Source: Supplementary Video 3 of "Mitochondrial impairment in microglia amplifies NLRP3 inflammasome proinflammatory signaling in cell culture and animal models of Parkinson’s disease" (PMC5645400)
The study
The authors treat cultured mouse microglia, the brain's resident immune cells, with two pesticides that inhibit mitochondrial complex I (rotenone and tebufenpyrad), with or without prior priming by the bacterial inflammogen LPS. They then examine mitochondria and inflammatory signalling.

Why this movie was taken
It is one of three matching time-lapses of primed microglia given vehicle, rotenone or tebufenpyrad; by the supplement's order this is the tebufenpyrad one. The cells are called wild-type microglia, probably the mouse microglial line used in the paper, though this is not stated outright. Priming elsewhere in the paper is 1 µg/mL LPS for 3 h, then washing; the tebufenpyrad dose for this movie is not given (1 µM in most experiments). Red is MitoSox Red, a live dye that reports mitochondrial superoxide. Single field, Cytation 3 imager, one image per hour, 13 frames. No clock or scale bar is visible in the frames seen, and the time of the first frame relative to treatment is not stated.

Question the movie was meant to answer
Does the MitoSox signal in primed microglia given tebufenpyrad change over time, and if so, when and in how much of the field?

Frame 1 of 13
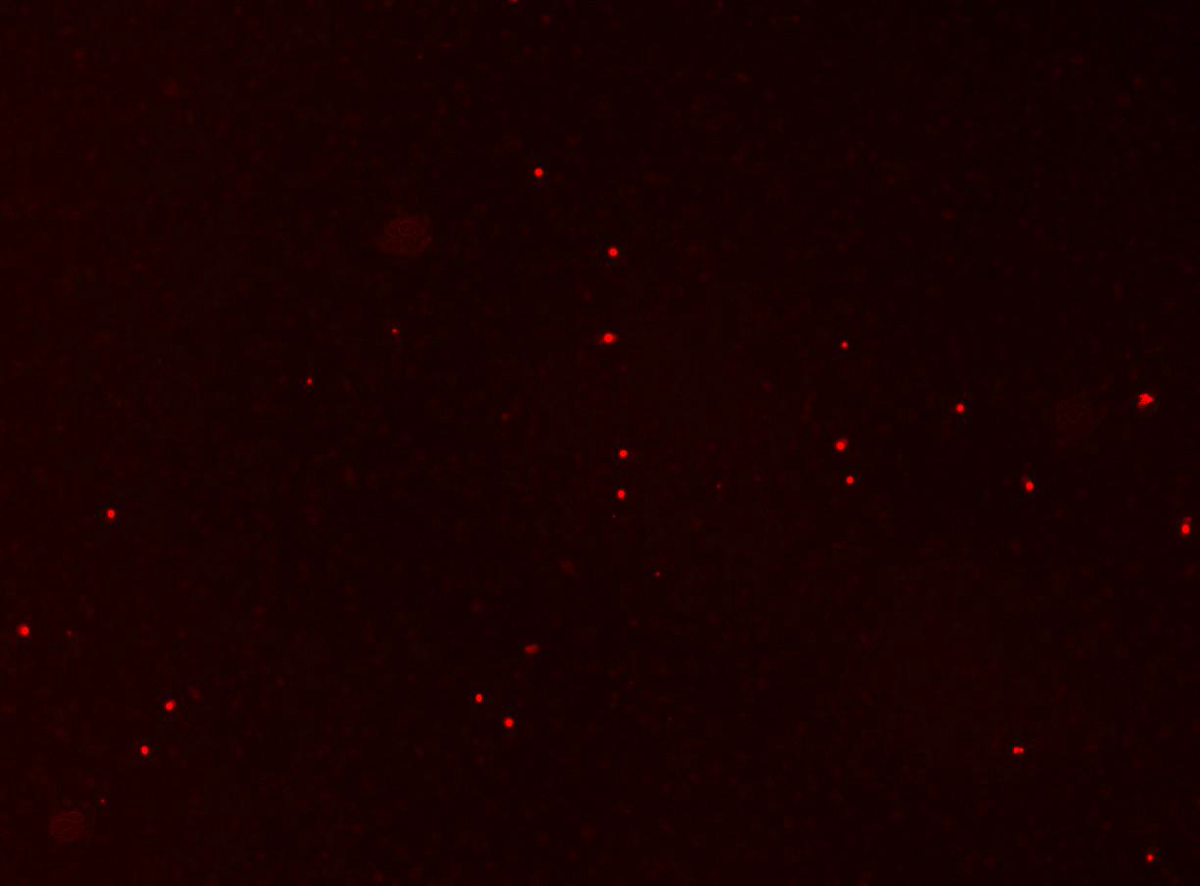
Microglia draw much of their ATP from mitochondria, where complex I passes electrons from NADH to ubiquinone and pumps protons as it does so. Tebufenpyrad, like rotenone, is known to block complex I near its quinone site; electrons then back up on the upstream flavin and iron-sulfur centres, where some leak to oxygen as superoxide. LPS acts earlier, through TLR4 and NF-κB, to raise pro-IL-1β and NLRP3, so mitochondrial superoxide could serve as a second signal for the inflammasome. Both links are contested in macrophages: prolonged LPS itself raises superoxide by reverse electron flow through complex I, which rotenone abolishes (PMC11946910), and complex I inhibition has been found to prevent NLRP3 activation (PMC9098388). MitoSox, a cation drawn into mitochondria by their membrane potential, fluoresces when oxidised and more strongly once bound to nucleic acid, so the movie tests whether and when this oxidant load rises.

At this first time point most of the microglia are probably producing little superoxide: only about two dozen compact, scattered sources stand out, while the rest of the field holds faint specks barely above background, probably low-signal cells. With no transmitted-light view, the unlit cells cannot be counted. The few bright sources are small and round, so they may be stressed or dying cells whose oxidised dye has reached nuclear DNA, or dye-laden debris. They are unlikely to be an early response to tebufenpyrad, because the primed vehicle culture opens with even more of them, about 65. They set the baseline for what follows.

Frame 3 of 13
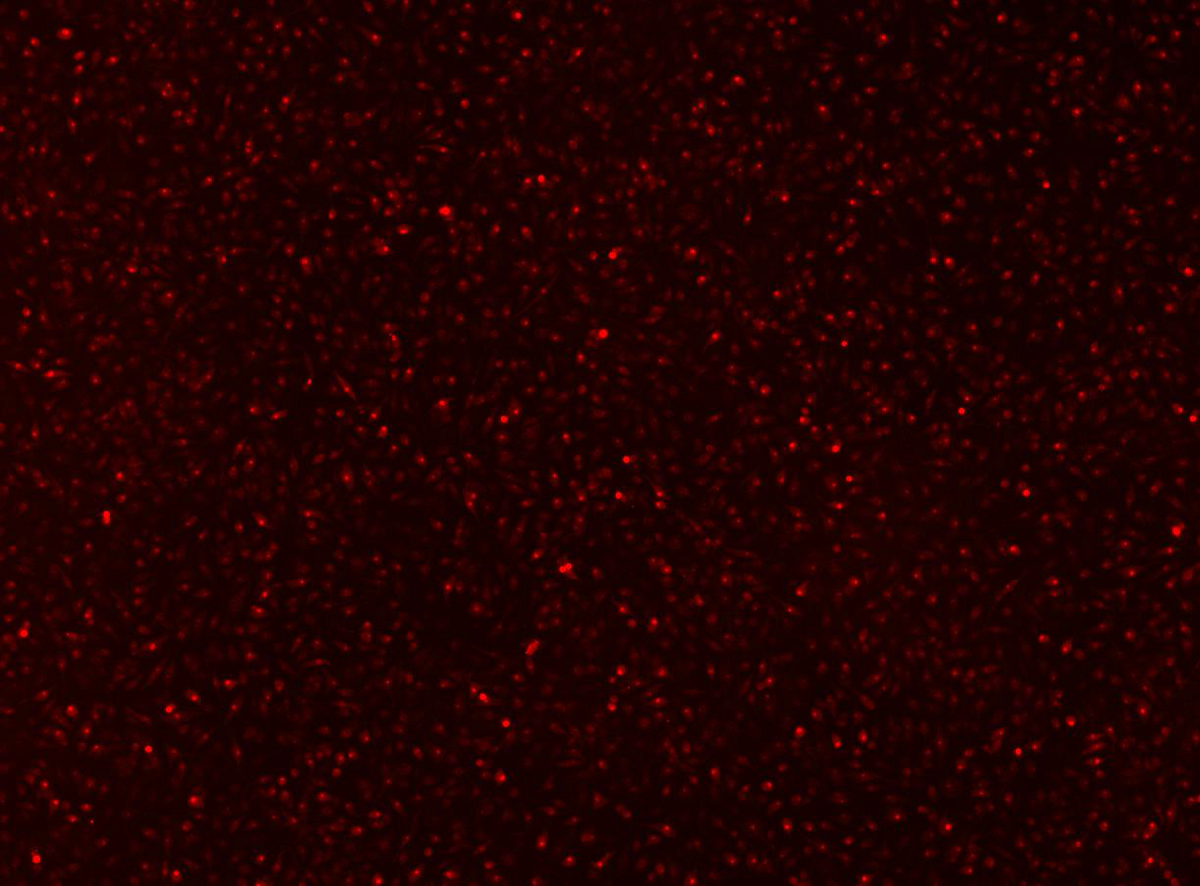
Microglia across the whole field are now accumulating oxidised MitoSox, consistent with a population-wide rise in mitochondrial superoxide. Over these two hourly steps, a dense sheet of cells first becomes faintly visible, then brightens clearly, and the clearly lit cells climb from about thirty to about 1,500. This supports the earlier guess that the dark field held many low-signal cells. Most cells rise together, with no spreading front, as expected if tebufenpyrad reaches them all at once, but brightness varies widely, perhaps through differences in mitochondrial content, membrane potential or antioxidant capacity.

Complex I block itself should take only minutes, so the slower climb probably reflects oxidised dye building up: MitoSox records cumulative oxidation, not the momentary rate of superoxide production. Priming, dye loading and background oxidation alone do not produce this rise: in the vehicle movie the sheet stays barely visible over the same two hours, with about 70 clearly lit sources throughout. The rotenone movie rises almost identically, which points to the shared block of complex I.

Many of the newly visible cells are oval or elongated, suggesting they remain attached. Most of the original compact sources barely move, which still fits rounded, dying cells or debris.

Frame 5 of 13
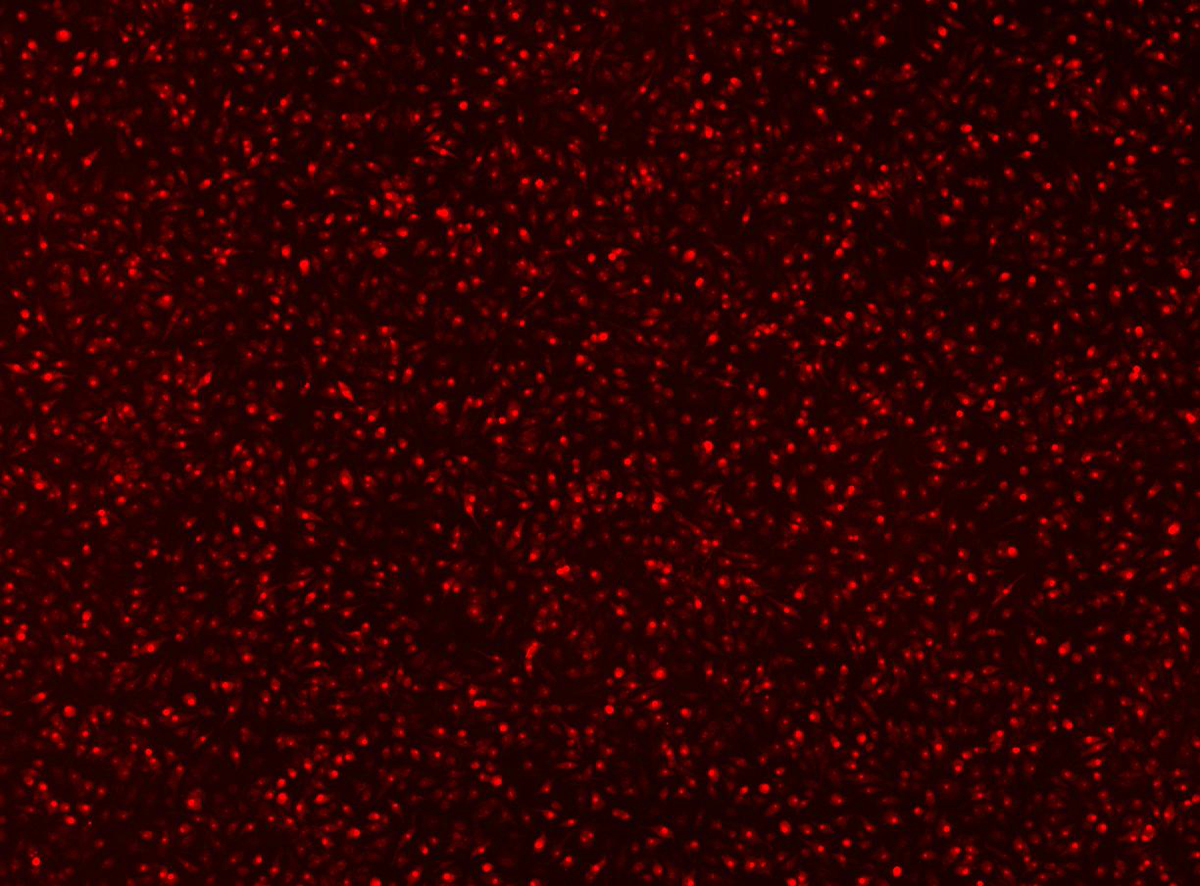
The microglia keep accumulating oxidised MitoSox, and a much larger share of them now approaches the brightness of the few early sources: strongly lit cells increase about fivefold over these two hours. The gain is already slowing, though. The sheet's signal above background rises by nearly half in the first hour but by about a fifth in the second, and dim cells far from the display ceiling slow too. Superoxide is probably still being made, but either its production is easing or the supply of unreacted dye within mitochondria is beginning to limit the signal. Cells diverge as they brighten: strongly lit microglia sit beside neighbours that remain dim, so differences probably arise within individual cells rather than from uneven pesticide exposure.

Several bright cells carry a compact, rounded core within a fainter, tapered body. This could be densely packed perinuclear mitochondria, or oxidised dye that has reached nuclear DNA, perhaps as membrane potential falls; the resolution cannot separate these. Nuclear binding would brighten the dye without a matching rise in superoxide: DNA raises MitoSox fluorescence 20- to 25-fold in solution (PMC6278870).

Because many cells that stayed in place now look compact and bright, that appearance alone is weaker evidence of death than I suggested earlier. The sheet shows no obvious cell loss, and elongated cells persist.

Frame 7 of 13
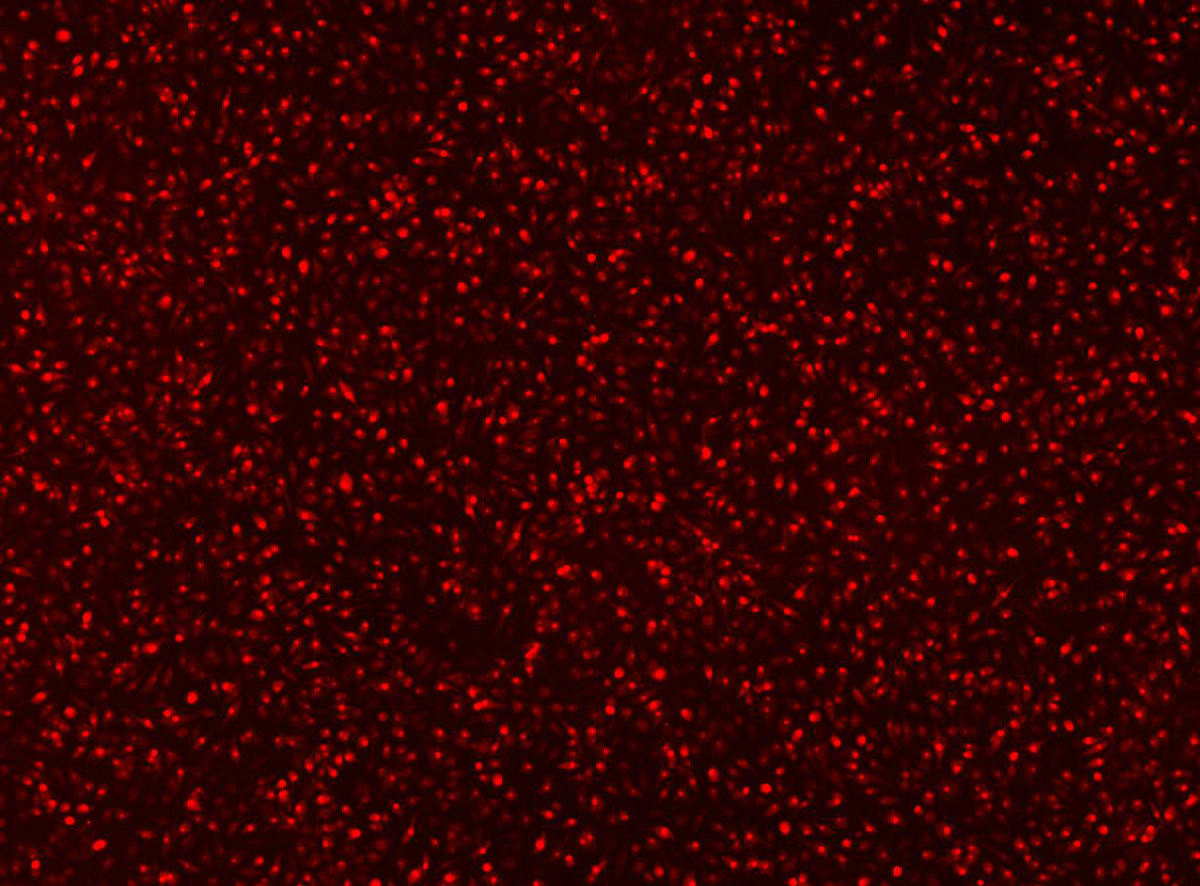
The microglia continue to accumulate oxidised MitoSox, but more slowly: the sheet's signal above background gains about a tenth in the first of these hours and only about a twentieth in the second. Dim and intermediate cells brighten by similar proportions, roughly 16 to 18% over both hours, so the dim ones are not catching up. Most of the added signal comes from cells already intermediate or bright, and tapered cells around the sparse patch become easier to see as they brighten.

A slower climb could mean that superoxide production is easing, that unreacted dye is running low, or that falling membrane potential draws less dye into mitochondria. The brightest cells also look close to the display ceiling, which would hide further gains in them.

Individual microglia largely keep their rank: recognisable bright cells and clusters stay bright in place, while many dim neighbours lag. That fits lasting differences between cells, or simply a dye that retains its history, better than brief oxidative bursts. The sheet still shows no obvious detachment, and elongated cells remain, so the oxidation is not yet accompanied by visible widespread death.

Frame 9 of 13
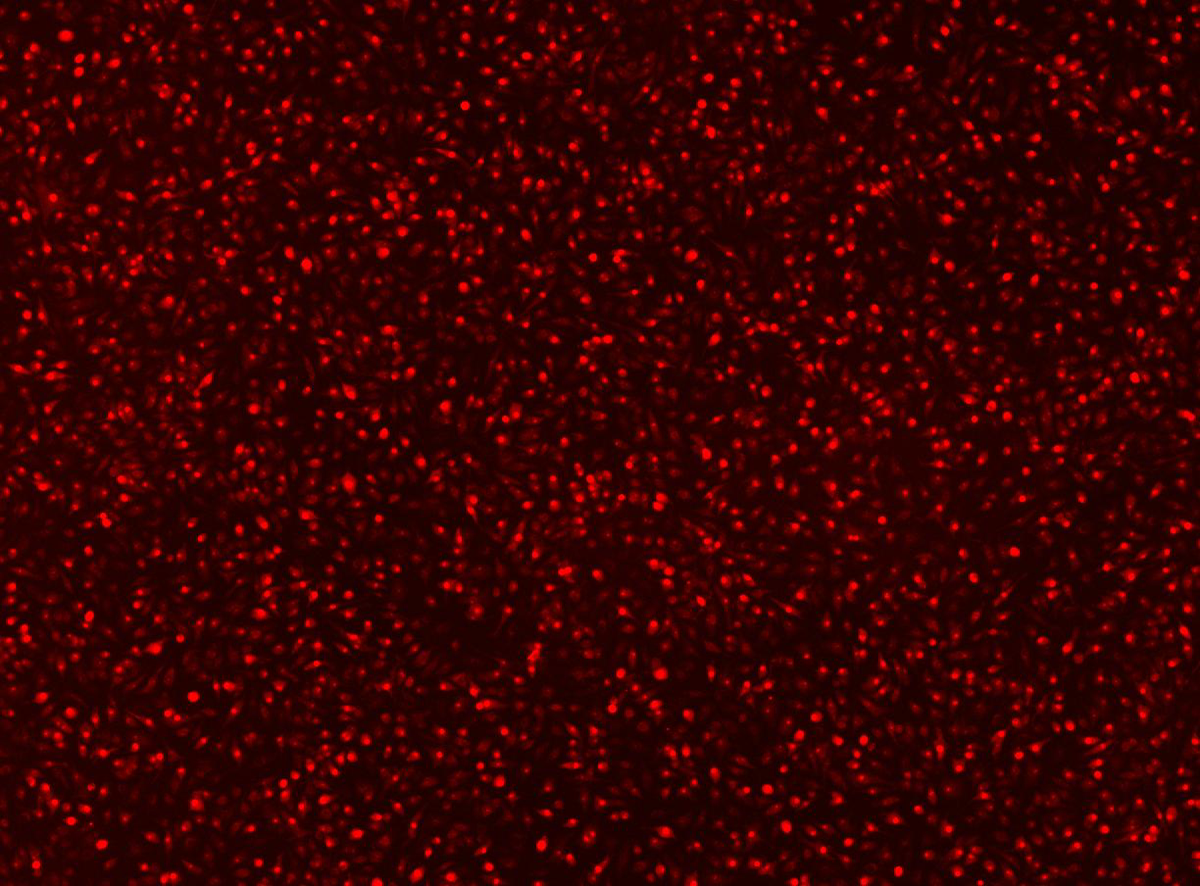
The microglia have stopped gaining oxidised MitoSox as a population: their summed signal above background changes by only about 1% over these two hours, reaching its peak midway. Beneath that balance cells begin to part, as intermediate ones slip by about 3 to 4% while bright ones still gain a few per cent. Display saturation could hide gains in the brightest cells, but it cannot explain why dim and intermediate neighbours, well below that ceiling, have also levelled off. Something shared by the whole population is more likely, such as depletion of unreacted dye, weaker dye uptake as membrane potential falls, or slower superoxide production. Rotenone-treated microglia level off at the same hour in their own movie, so the limit is not peculiar to tebufenpyrad. A plateau therefore does not show that complex I has recovered, because the dye retains earlier oxidation.

Most recognisable bright cells and clusters hold their places and their rank. The share of elongated cells is unchanged, so there is no sign of general retraction, and the sheet is not visibly thinning. Sustained signal alone does not prove viability, since oxidised dye bound to DNA could persist in damaged cells.

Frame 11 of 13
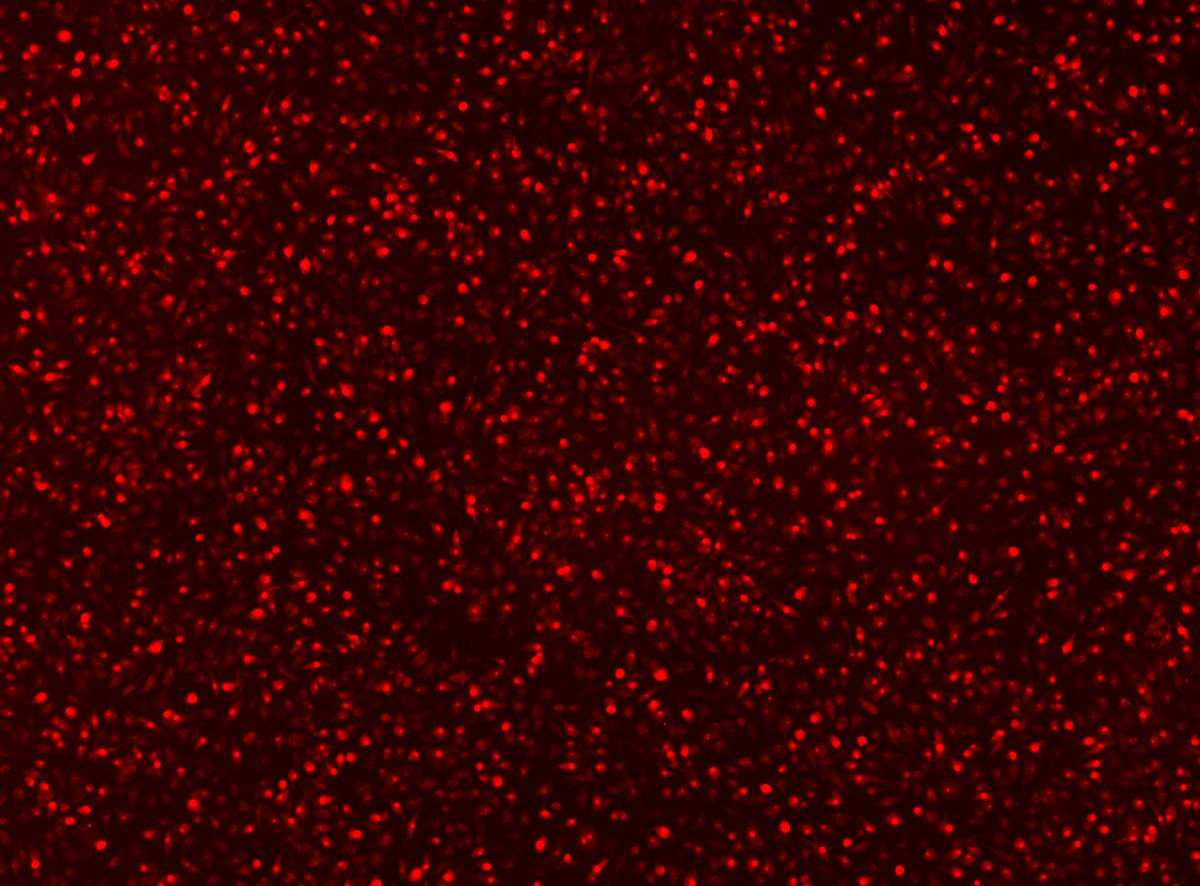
The microglia are now losing some oxidised MitoSox. The change is modest but widespread: about half the cells dim noticeably over these two hours and fewer than a fifth brighten, with intermediate cells down by roughly 6 to 9%. Their summed signal falls as well as their peak brightness, so a focus shift alone is unlikely to explain it. The brightest cells hold steady, although the display ceiling could conceal losses there. Loss of dye from the cells, bleaching, or movement of dye within them probably now outweighs the little new product being added. Rotenone-treated microglia fade in the same way, so this is not specific to tebufenpyrad. Fading does not show that superoxide production has stopped: if production continues without available dye, it would be missed.

The same bright cells still stand among dim neighbours, so those neighbours are not simply catching up late. Tapered cells remain distinct across the sheet. With no visible thinning or widespread rounding, the movie still gives no sign of mass detachment or lytic death, although membrane integrity and inflammasome activation are not measured here.

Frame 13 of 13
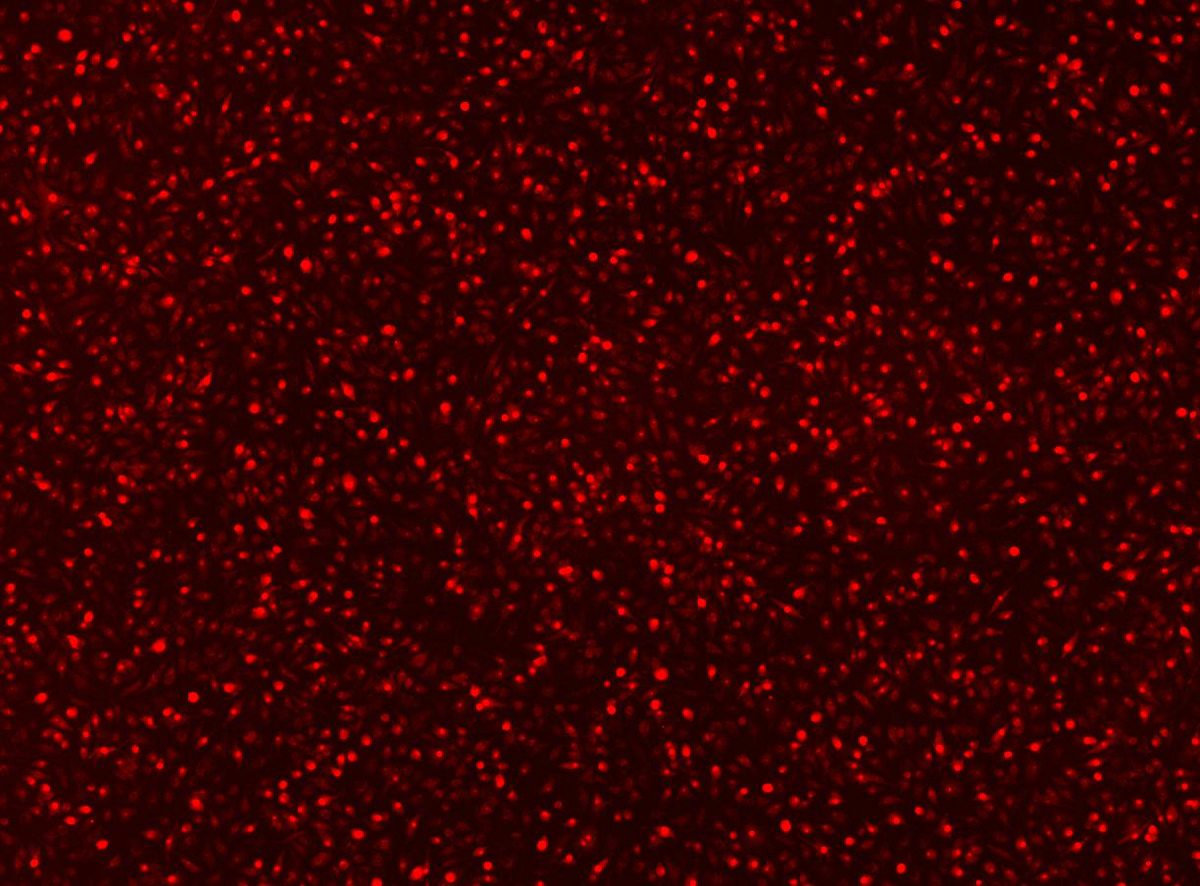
The microglia end the movie still holding most of their oxidised MitoSox, but they continue to fade: about half dim again over these two hours, intermediate cells by roughly 6 to 8%, while the brightest keep their signal. The loss repeats at the previous pace and appears in summed as well as peak signal, so it probably reflects bleaching, dye leaking or being pumped out, or redistribution within cells, and need not mean that less superoxide is being made.

Bright cells stay almost where they were, typically shifting by a small fraction of a cell width, and local clusters neither disperse nor gather beyond their earlier jitter. Movement therefore gives no evidence that the strongly oxidised cells are alive and motile; the compact sources present from the start, possibly dying cells or debris, drift at least as far over the movie. Tapered cells persist and the sheet is not visibly thinning.

Overall, oxidation rose across nearly the whole field during roughly the first six hours, unevenly from cell to cell, levelled off near seven hours and then slowly declined. Primed cells given vehicle stay barely lit for the length of their movie and those given rotenone follow nearly the same course, so the rise fits complex I inhibition rather than priming, dye loading or background oxidation alone.

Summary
Tebufenpyrad is known to block complex I near its quinone site, so electrons back up and can leak to oxygen as superoxide. LPS priming raises inflammasome components that mitochondrial oxidants could help activate, although in macrophages complex I inhibition has been found to prevent NLRP3 activation (PMC9098388). MitoSox enters mitochondria by their membrane potential, and its oxidised product binds nucleic acid and accumulates.

Counting from the first frame, the microglia began with little oxidised dye: at 0 h only about two dozen compact sources stood out. By 2 h cells across the field had brightened together. The rise was fastest to about 3 h, then slowed, and the signal above background peaked near 7 h. From 8 to 12 h roughly half the cells faded, intermediate ones by about 6 to 9% every two hours, while the brightest held. Brightness stayed uneven between neighbours, and tapered cells persisted without visible mass detachment. The levelling probably reflects exhausted dye, weaker uptake or slower superoxide production, and the fading bleaching or dye loss. Because the dye stores past oxidation, neither shows recovery or continued production.

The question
Yes, the MitoSox signal changes. It rises from scattered sources at 0 h (frame 1) to cells across nearly the whole field by 2 h (frame 3), strengthens at 4 h (frame 5), and gains little after 6 h (frame 7). Frame 9 lies on the plateau, and frames 11 and 13 show a slow, widespread dimming. The rise is field-wide but unequal, with many cells remaining dim.

The movie answers timing and extent clearly within this field, and the companion movies strengthen the cause. In primed cells given vehicle the sheet stays barely visible for 11 h, with about 70 clearly lit compact sources at 2 h against about 1,500 clearly lit cells here. Rotenone gives nearly the same rise, plateau hour and fading. Priming, dye loading or background oxidation alone therefore do not explain the rise, and complex I inhibition probably does. Limits remain: one field per condition, treatment assigned by the supplement's order, unknown treatment time, saturation of bright cells, and a dye whose brightness also depends on DNA binding.

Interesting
1. Neighbouring microglia differ in oxidised dye, and cells keep their rank closely from 4 to 12 h (rank correlation about 0.92). This may reflect lasting differences in mitochondrial content, potential or antioxidant defence. I am confident of the pattern but not the cause; dye memory contributes. Test with single-cell tracking, a mitochondrial mass dye and a reversible redox sensor.

2. Many bright cells have a compact core within a fainter body, and the brightest cells hold their signal late while intermediate ones fade, though saturation could hide their losses. Oxidised dye may be moving to nuclear DNA as membrane potential falls. My confidence is low at this resolution. Test with confocal imaging, a nuclear stain and TMRM.

3. In LPS-treated macrophages, superoxide comes from reverse electron flow through complex I and rotenone abolishes it (PMC11946910), yet here both complex I inhibitors raise the signal far above the primed vehicle. These microglia may instead leak electrons during forward flow, perhaps because brief priming does not establish reverse flow. My confidence is high for the contrast between movies and low for the mechanism. Test with a superoxide probe that does not bind DNA, a longer LPS exposure and succinate dehydrogenase inhibition.

